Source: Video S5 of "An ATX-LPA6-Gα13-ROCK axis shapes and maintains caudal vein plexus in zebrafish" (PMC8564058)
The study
The authors use zebrafish mutants and inhibitors to test what autotaxin (ATX), a secreted enzyme that makes the lipid LPA, does in embryonic blood vessels. Zebrafish have two ATX genes, atxa and atxb.

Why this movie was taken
It follows the tail vessels of one living atxb-/- embryo; a wild-type embryo was filmed the same way for comparison (Video S3). The line is Tg(fli1:EGFP): EGFP, shown in grey, marks endothelial cells. Single panel, confocal z-stack projection, lateral view. From dorsal (top) to ventral, the paper lists the tail vessels as dorsal longitudinal anastomotic vessel, intersegmental vessels, caudal aorta, and caudal vein or its plexus. Images were taken every 20 min for 4 h from 25 h post fertilization. No clock or scale bar is printed; the file has more frames than time points, so some may be repeats or blends.

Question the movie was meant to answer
How do the shape and arrangement of the tail vessels, especially the caudal vein region, change over these hours in an embryo lacking ATXb?

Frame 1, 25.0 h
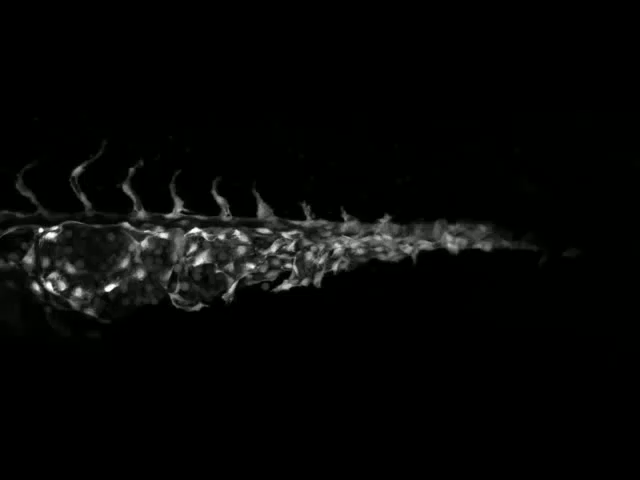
The tail vasculature of this atxb-/- embryo is still being built, in a head-to-tail wave. Fli1:EGFP marks its endothelial cells. Normally, blood runs tailward in the caudal aorta and returns through the caudal vein. Intersegmental vessels sprout dorsally from the aorta, a step known to be driven by VEGF, while vein endothelium sprouts ventrally, largely under BMP control (PMC7518251), and its sprouts join into the caudal vein plexus, a honeycomb of channels that later houses blood stem cells. Autotaxin makes LPA, which the study links through LPA6, Gα13 and ROCK, and so probably actomyosin tension, to the plexus's shape. The movie asks what the plexus becomes when ATXb is missing.

The intersegmental vessels show the wave: toward the trunk they are long, bent stalks, whereas near the tail tip they are only buds with fine protrusions. Beneath the aorta, the trunkward venous region already encloses wide, sac-like spaces containing dim round cells, probably blood cells or their precursors. Further back, the venous endothelium is a crowded strand of cells with little resolved lumen, and a few cells send pointed processes ventrally, consistent with early sprouting. The wild-type embryo filmed the same way also starts with a broad trunkward vein, so width alone is not abnormal at this age; its vein is more evenly packed with cells, and its ventral sprouts are already longer and branched.

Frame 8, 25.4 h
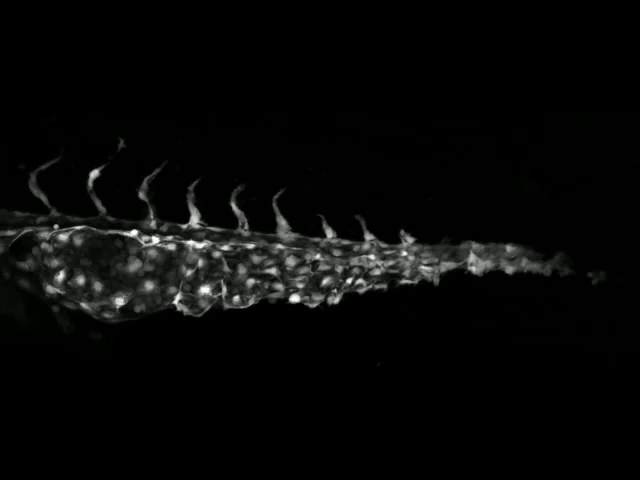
The venous endothelium is closing off pockets along its ventral side, but it has not yet made one continuous space. In the mid-tail, a free, hooked endothelial edge first closed into a small pocket; by now the pockets have enlarged behind a scalloped outer wall, with an upright partition between them. Further back, separate pointed cells have given way to a smoother edge. Neighbouring cells probably joined around spreading lumens, though slight tilting of the tail could exaggerate the smoothing. The wide trunkward space persists, and the crowded strand behind it has loosened into rounded and spindle-shaped cells with dark gaps. Two kinds of rounded profile now stand out: small, dim, uniform discs inside the spaces, probably blood cells of the posterior blood island, and larger, brighter, hazy-edged ones, more likely the thick nuclear regions of endothelial cells lying flat in the vein's side wall.

Dorsally, the intersegmental wave continues: the rear buds have become short stalks, and one trunkward vessel now ends in a small branched tip, consistent with a tip cell exploring for neighbours before the dorsal anastomosis. Dorsal sprouting therefore proceeds without ATXb. A fine process bridges the venous front and endothelium nearer the tail tip, perhaps the next connection.

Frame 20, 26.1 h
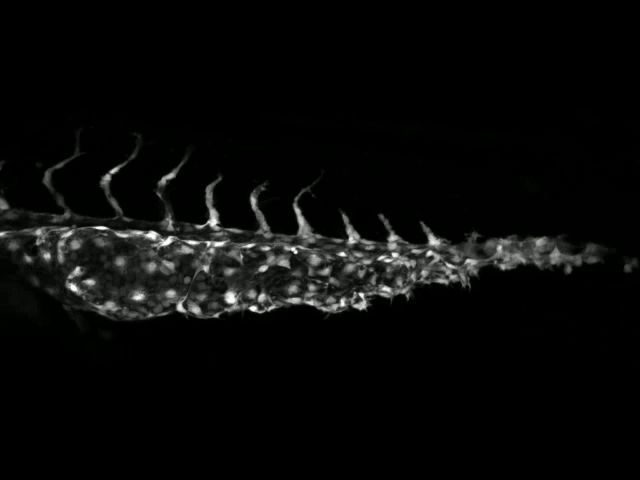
The venous spaces are merging tailward while the endothelium behind them sends out new sprouts. At 25.4 h an upright wall split the mid-tail floor into scalloped pockets. That wall shrank to a bright knot, and now only a few frayed strands remain beside a bright cell on the floor, next to a broader, darker space. The partition next to the trunkward sac has become one thin strand stretched from the dorsal venous wall to a ventral endothelial cell, with dim discs, probably blood cells, crowded on both sides. Lumen expansion, perhaps helped by early blood pressure, or retraction of cells between pockets could explain this. In a normal plexus, persistent partitions give the honeycomb. Weak partitions would fit reduced LPA–ROCK signalling, but this movie does not report tension.

Toward the tail tip, the ventral edge now bristles with fine, filopodia-like processes, and one sprout near the mid-tail floor already curls into a tiny ring, so loss of ATXb has not abolished ventral sprouting. Dorsally, the rearmost established bud has become a stalk, a new bud is emerging behind it, and the sixth visible intersegmental vessel has extended a fine, forked tip.

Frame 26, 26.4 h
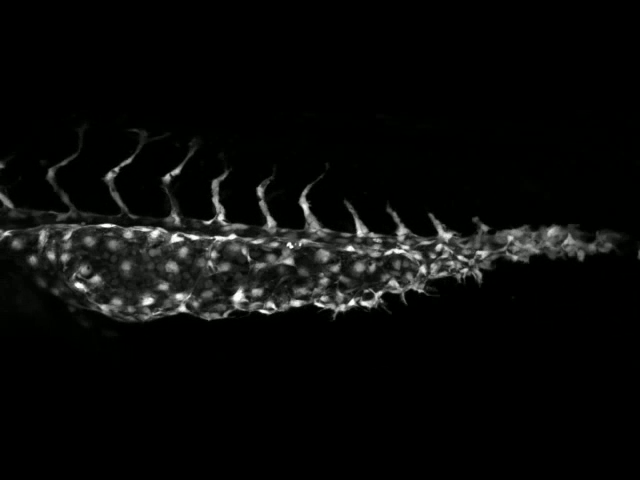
The venous walls are being rearranged while both sprouting fronts keep advancing. The strand that separated the trunkward sac from the mid-tail space has faded to a barely traceable line, and the ventral cell anchoring it has flattened into the floor. The strand has probably thinned or detached under lumen expansion, although a shift in depth could also dim it. Division has not ended, though: behind the fading strand, two endothelial processes now hang from the dorsal venous wall into the mid-tail, the tailward one curving down from a bright cell. They could be the start of a new partition or remnants of an old one. Dim discs, probably blood cells, lie on both sides of the faint strand, so it is not a complete barrier in this view.

Dorsally, the second fully visible intersegmental vessel has spread its tip both ways along the body axis, as tip cells do when starting the dorsal longitudinal anastomosis; no join with a neighbour is visible yet. The rearmost bud is now a short stalk with a forked tip. Ventrally, sprouts near the tail tip still probe outward, and the bridge to the tailward endothelium persists, suggesting a stable contact rather than a passing filopodium.

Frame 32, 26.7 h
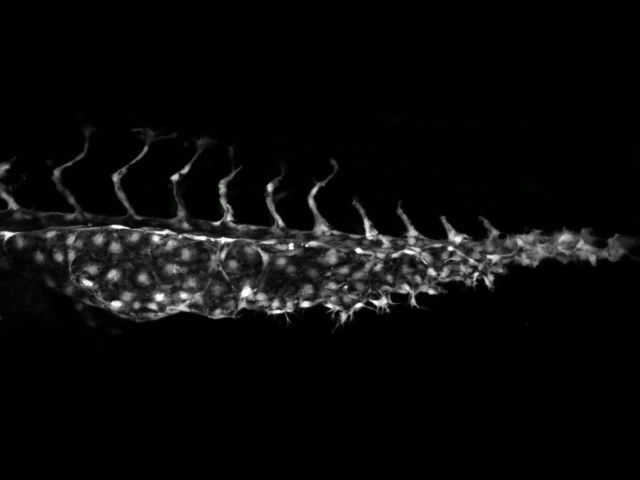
The venous chamber is still subdivided, and its mid-tail walls are now clearer: the processes that hung from the dorsal venous wall have become two thin endothelial arches that outline a rounded compartment. Endothelial cells may have stretched across the space or been drawn taut as lumens expanded on either side, but a change in focal depth could also have revealed existing walls. A fainter curved wall also shows in the trunkward sac. This mutant can therefore still form or keep some partitions. The bright, hazy round profiles within each compartment are probably endothelial cells of the near side wall seen face on, so the compartment itself may hold less than it seems to.

Ventrally, sprouting has strengthened. One slender process is now a thicker stalk with a branched foot, a neighbouring small loop has opened into a spiky sprout, and fine filopodia extend from the mid-tail floor. Dorsally, the third full intersegmental vessel has spread its tip along the body axis, close to its trunkward neighbour's branch but not visibly joined, and the sixth has lengthened.

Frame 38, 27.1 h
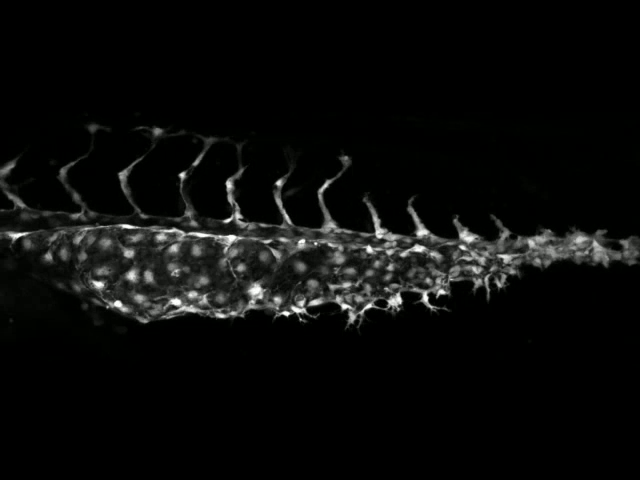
The dorsal longitudinal anastomosis is now assembling in this atxb-/- embryo: thin fli1:EGFP-positive processes link the tips of the second, third and fourth full intersegmental vessels, at least in projection. Tip cells that were only spreading toward each other have probably made contact, the step that normally precedes junction formation and a shared lumen. The first vessel's tip has also spread, but a gap to the second remains.

Ventrally, the venous sprouts are beginning to join sideways. Neighbouring sprouts now share an arched strand that encloses small empty spaces against the venous floor, and the branched foot farther tailward has extended longer processes. This is how plexus loops are normally made, so loop formation can start without ATXb; whether the loops last is the open question.

Inside the chamber, the rounded mid-tail compartment persists, although its tailward wall looks thinner. Behind it, some oblique endothelial strands have lost definition and the space looks more open, consistent with lumen expansion, though slight tail movement could contribute.

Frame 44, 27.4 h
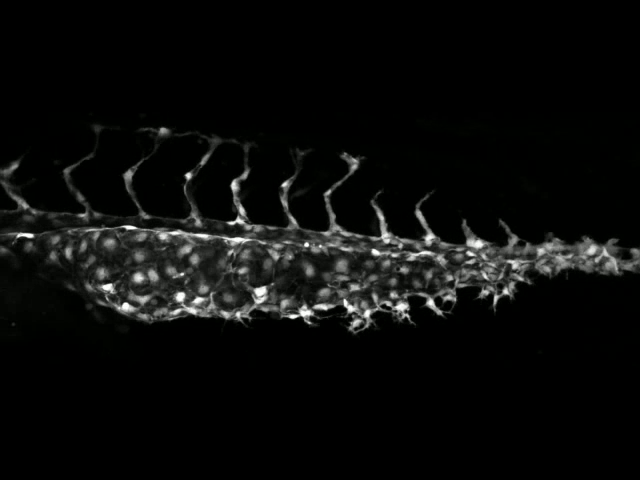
The ventral venous sprouts in this atxb-/- embryo are now closing into small plexus loops. The branched foot near the tail tip, whose longer process ended freely at 27.1 h, now connects back to the venous wall through a thin strand, enclosing two small gaps. Tip cells have probably met and adhered. Just tailward, neighbouring sprouts share a base around another tiny gap, the mid-tail sprout cluster has become more looped, and a thread is beginning to close off a slit beneath the mid-tail floor. So the mutant can build meshes; whether they become perfused or persist is still untested.

Inside the chamber, the long oblique arch behind the mid-tail compartment is no longer distinct, but thin curved lines now ring bright round profiles near the floor. These could be new partitions, or simply the borders of flat endothelial cells around their own nuclei in the side wall. Internal partitions seem to be rearranging rather than simply disappearing, though a focal shift could contribute.

Dorsally, the fifth and sixth vessels have spread their tips along the body axis, and the eighth has lengthened into a fine tip. Neither the fourth and fifth nor the fifth and sixth have visibly joined. The first and second have not joined either, although the second to fourth are linked, so sprouting follows a head-to-tail wave but joining does not follow it strictly.

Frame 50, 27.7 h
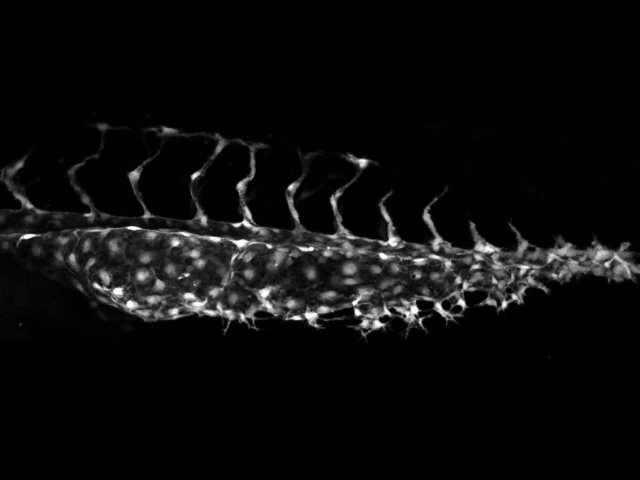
The venous sprouts of this atxb-/- embryo are linking into a chain of plexus loops beneath the vein. The notches between the mid-tail sprout cluster, the branched foot and the sprouts behind it were open ventrally; endothelial strands now span them, closing empty, cell-free meshes. Further trunkward, the thread beneath the venous floor now runs unbroken across the slit it had begun to enclose. The loops seen earlier beside the foot persist, so early connections last at least this long. New filopodia extend from the mid-tail floor, so sprouting continues.

Inside the chamber, the rounded mid-tail compartment is no longer outlined. One oblique strand from the dorsal wall stands out more strongly than before, and the bright cell near the floor has spread branched processes. Endothelium has probably rearranged around growing lumens, though a focal shift may contribute.

Dorsally, a fine process now appears to join the fifth and sixth vessels while the fourth–fifth gap and a narrow first–second gap remain. Anastomosis is therefore advancing from more than one starting point, probably wherever neighbouring tips first come within reach.

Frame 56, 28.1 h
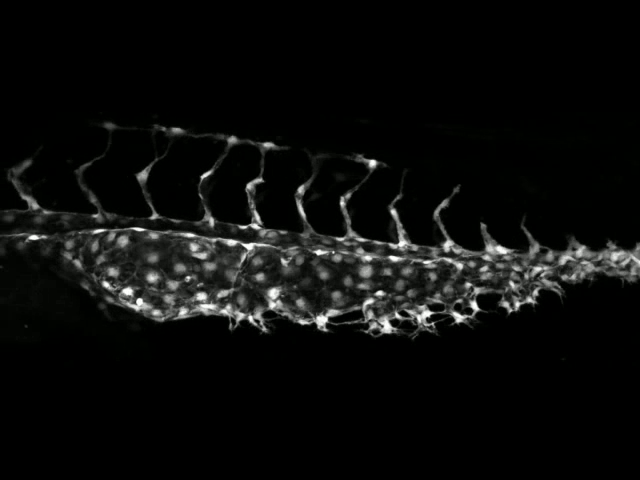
The ventral sprouts of this atxb-/- embryo are consolidating into a lacy row of plexus meshes beneath the main venous chamber. In the mid-tail, sprouts that ended in free, spiky filopodia at 27.7 h are now bridged ventrally by strands around several small gaps, so tip cells have probably met and exchanged exploratory processes for lasting contacts. The two loops beside the branched foot remain, though they look smaller. Further trunkward, the slit beneath the floor is still bounded by its thin strand, and the floor sprouts there have branched more. Without ATXb, meshes can therefore form and persist for tens of minutes, yet they remain a fringe below a broad chamber crossed by one lasting oblique partition. This differs from the wild-type embryo at the same point, where large empty meshes already cut well into the depth of the vein; the enclosed gaps there cover roughly four to five times more area.

Dorsally, a thin process now closes the gap between the first and second full vessels. The fifth–sixth link persists, the fourth–fifth gap has narrowed but is still open, and the seventh vessel has extended a finer, longer tip.

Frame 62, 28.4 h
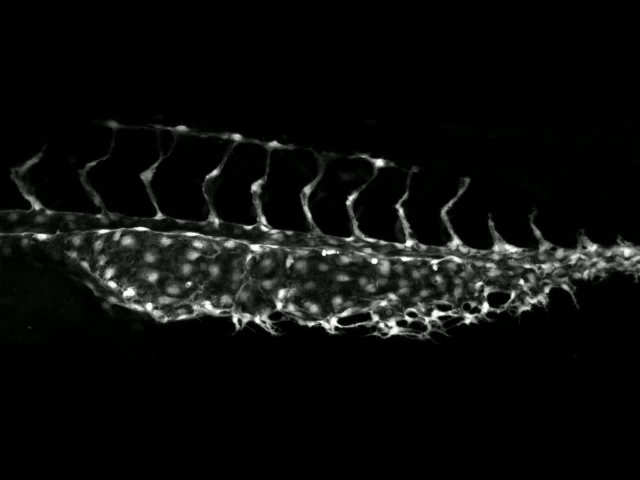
The ventral meshes of this atxb-/- embryo are being strengthened as well as retained. Beneath the mid-tail floor, the fine thread that bounded the slit has become a thicker endothelial band, and the bright cell at its trunkward end has spread along it. Endothelial cells have probably moved onto the bridge, turning a filopodial contact into a more substantial wall. Near the tail tip, the largest gap has become rounder and more fully enclosed, while filopodia still project beyond the lace.

Inside the chamber, the lasting oblique strand is less distinct and merges into a fine web near the floor, so it may be thinning or rearranging, although focal depth could contribute. The bright round profiles largely keep their arrangement, as expected of cells anchored in the side wall rather than floating blood cells, and the chamber remains broad.

Dorsally, two more links are closing. A fine process now bridges the fourth and fifth vessels, the gap left open when the fifth and sixth joined, and the seventh vessel's widened tip meets a thread from the sixth's branch, at least in projection. The ninth has lengthened and the eleventh bud is more distinct, so the intersegmental wave is still moving tailward.

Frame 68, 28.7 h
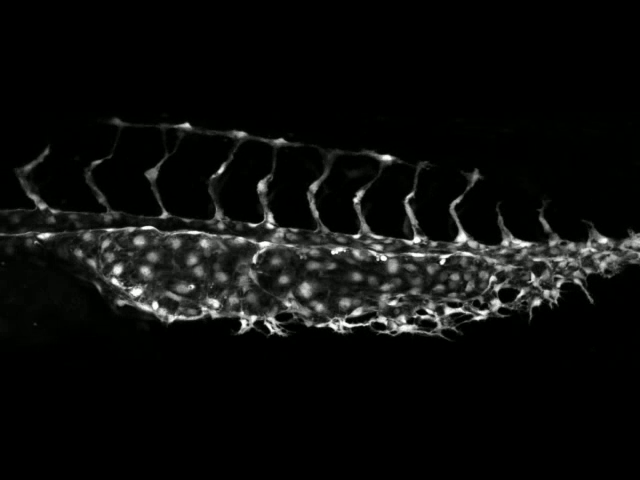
The venous endothelium of this atxb-/- embryo is remodelling its internal walls rather than steadily losing them. The oblique strand that looked faint at 28.4 h has given way to a curved wall that bulges trunkward from the dorsal venous wall, then sweeps tailward to the floor. There, the bright branched cell has given way to a broad, web-like patch. Lumen expansion behind the partition could bow it this way while endothelial cells shift its foothold, although depth may also differ. At the chamber's tailward end, a similar curved edge now separates the chamber from endothelium opening into gaps, so the meshwork is extending tailward.

Most ventral loops persist, but the mid-tail slit is narrower with a separate gap behind it, suggesting that meshes are still being reshaped. Longer processes project near the tail tip.

Dorsally, the links made at 28.4 h are filling out: the fourth–fifth and sixth–seventh bridges are now more robust, so the dorsal vessel is continuous in projection from the first to the seventh full vessel. The seventh's tip already reaches tailward, and the eighth vessel's blunt tip has become branched, probably the next pair to meet.

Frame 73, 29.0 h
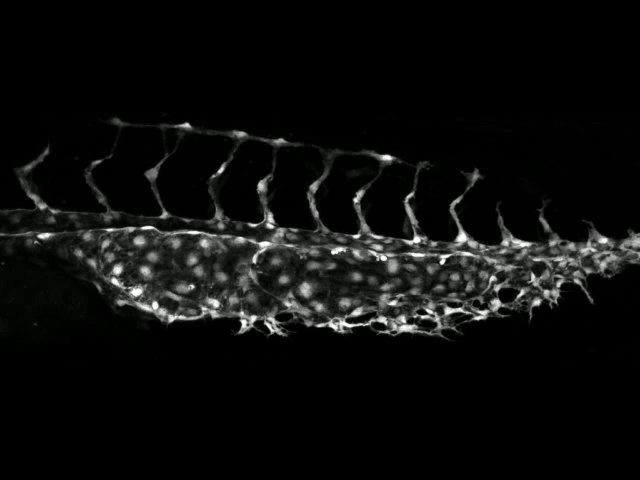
The tail vessels of this atxb-/- embryo show no change over this interval because it holds the same image as before. Even the ventral filopodia keep exactly the same shapes, which living cells would not do. The file contains 13 distinct time points, as expected from one every 20 min over 4 h, so this is the last one held on screen and says nothing about vessel stability.

The end state is therefore the one already described. Without ATXb, dorsal anastomosis has linked the first to seventh full intersegmental vessels, while the eighth still ends in a free, branched tip. Venous endothelium has sprouted and closed meshes, but these form a lacy fringe beneath a broad chamber, with a curved partition still inside it. The wild-type embryo at its last time point has instead become a honeycomb: enclosed empty gaps cover roughly three to four times more area, and its largest are about four to five times larger. The contrast fits impaired subdivision of the vein when LPA–ROCK signalling is low, although it is one embryo of each kind, and weak blood flow could contribute.

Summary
The tail's endothelial cells build vessels on two fronts: intersegmental sprouts climb from the aorta and join dorsally, while venous cells sprout ventrally and normally interlink into a perfused plexus. In this atxb-/- embryo, both fronts advanced tailward. At 25.0 h the trunkward intersegmental vessels were stalks and the rear ones buds. Tips spread along the body axis by 26.4 h, the second to fourth vessels were linked by 27.1 h, and by 28.7 h links ran from the first to the seventh.

The venous region began as unequal pockets. One mid-tail wall broke down by 26.1 h and another faded by 26.4 h, leaving a broad chamber, but division never ended: arches outlined a compartment at 26.7–27.4 h, an oblique strand lasted through 28.4 h, and a curved partition remained at 28.7 h. Ventral sprouts closed into loops mainly from 27.1 h, forming a lacy row by 28.1 h that was partly reinforced by 28.4 h. The 29.0 h frame repeats the last time point. The file holds 13 images taken 20 min apart, so label times can run up to about 20 min early.

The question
Largely answered for this embryo when it is set beside the wild-type movie (identified by file order). Both start with a broad trunkward vein. The wild type already has longer, branched ventral sprouts, and over the same 4 h large empty meshes cut into the depth of its vein to make a honeycomb. The mutant keeps a broad chamber with few partitions, and its meshes stay small and confined to a ventral fringe; at the end, enclosed gaps cover roughly a third to a quarter of the wild-type area. Paired cross-section movies agree: the vein of the one taken to be the mutant opens into one large, thin-walled lumen, while the other is split into small channels. Loss of ATXb therefore did not prevent sprouting, loop closure or dorsal anastomosis here, but went with poor subdivision of the vein.

The cause is not shown. These are single embryos, projection hides depth, and atxa may compensate. Weak flow is a rival or added cause, since the study reports that flow falls at about the same time, and embryos with no heartbeat also develop an inflated vein without a network by 48 h (PMC10706262).

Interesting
1. Dorsal anastomosis was not strictly head-to-tail. The second to fourth vessels joined before the first and second, and the fifth–sixth link came before the fourth–fifth. The most trunkward visible vessel still ended freely at the end. A lagging trunkward vessel also occurs early in the wild type, so this is probably not due to ATXb loss. Contact may depend on each tip's reach, or depth may hide links. Moderate confidence; image several embryos at one-minute intervals with a junction marker.

2. Most bright round profiles in the chamber are probably endothelial cells of its side wall, not trapped blood. They are spaced out, some are ringed by thin borders, and their pattern carries over between time points more than chance allows; in cross-section the bright bodies lie in the wall around a dark lumen. The smaller dim discs at early times are better candidates for blood cells. Moderate confidence; combine a nuclear endothelial reporter with gata1 and dye angiography.

3. Internal partitions broke, bowed and moved while ventral loops mostly persisted. Lumen pressure or weak actomyosin tension could make internal walls less stable, though focal depth could mimic this. Low confidence; track walls in full z-stacks, image myosin, stop the heart in both genotypes, and restore LPA6 or ROCK signalling only in endothelium.

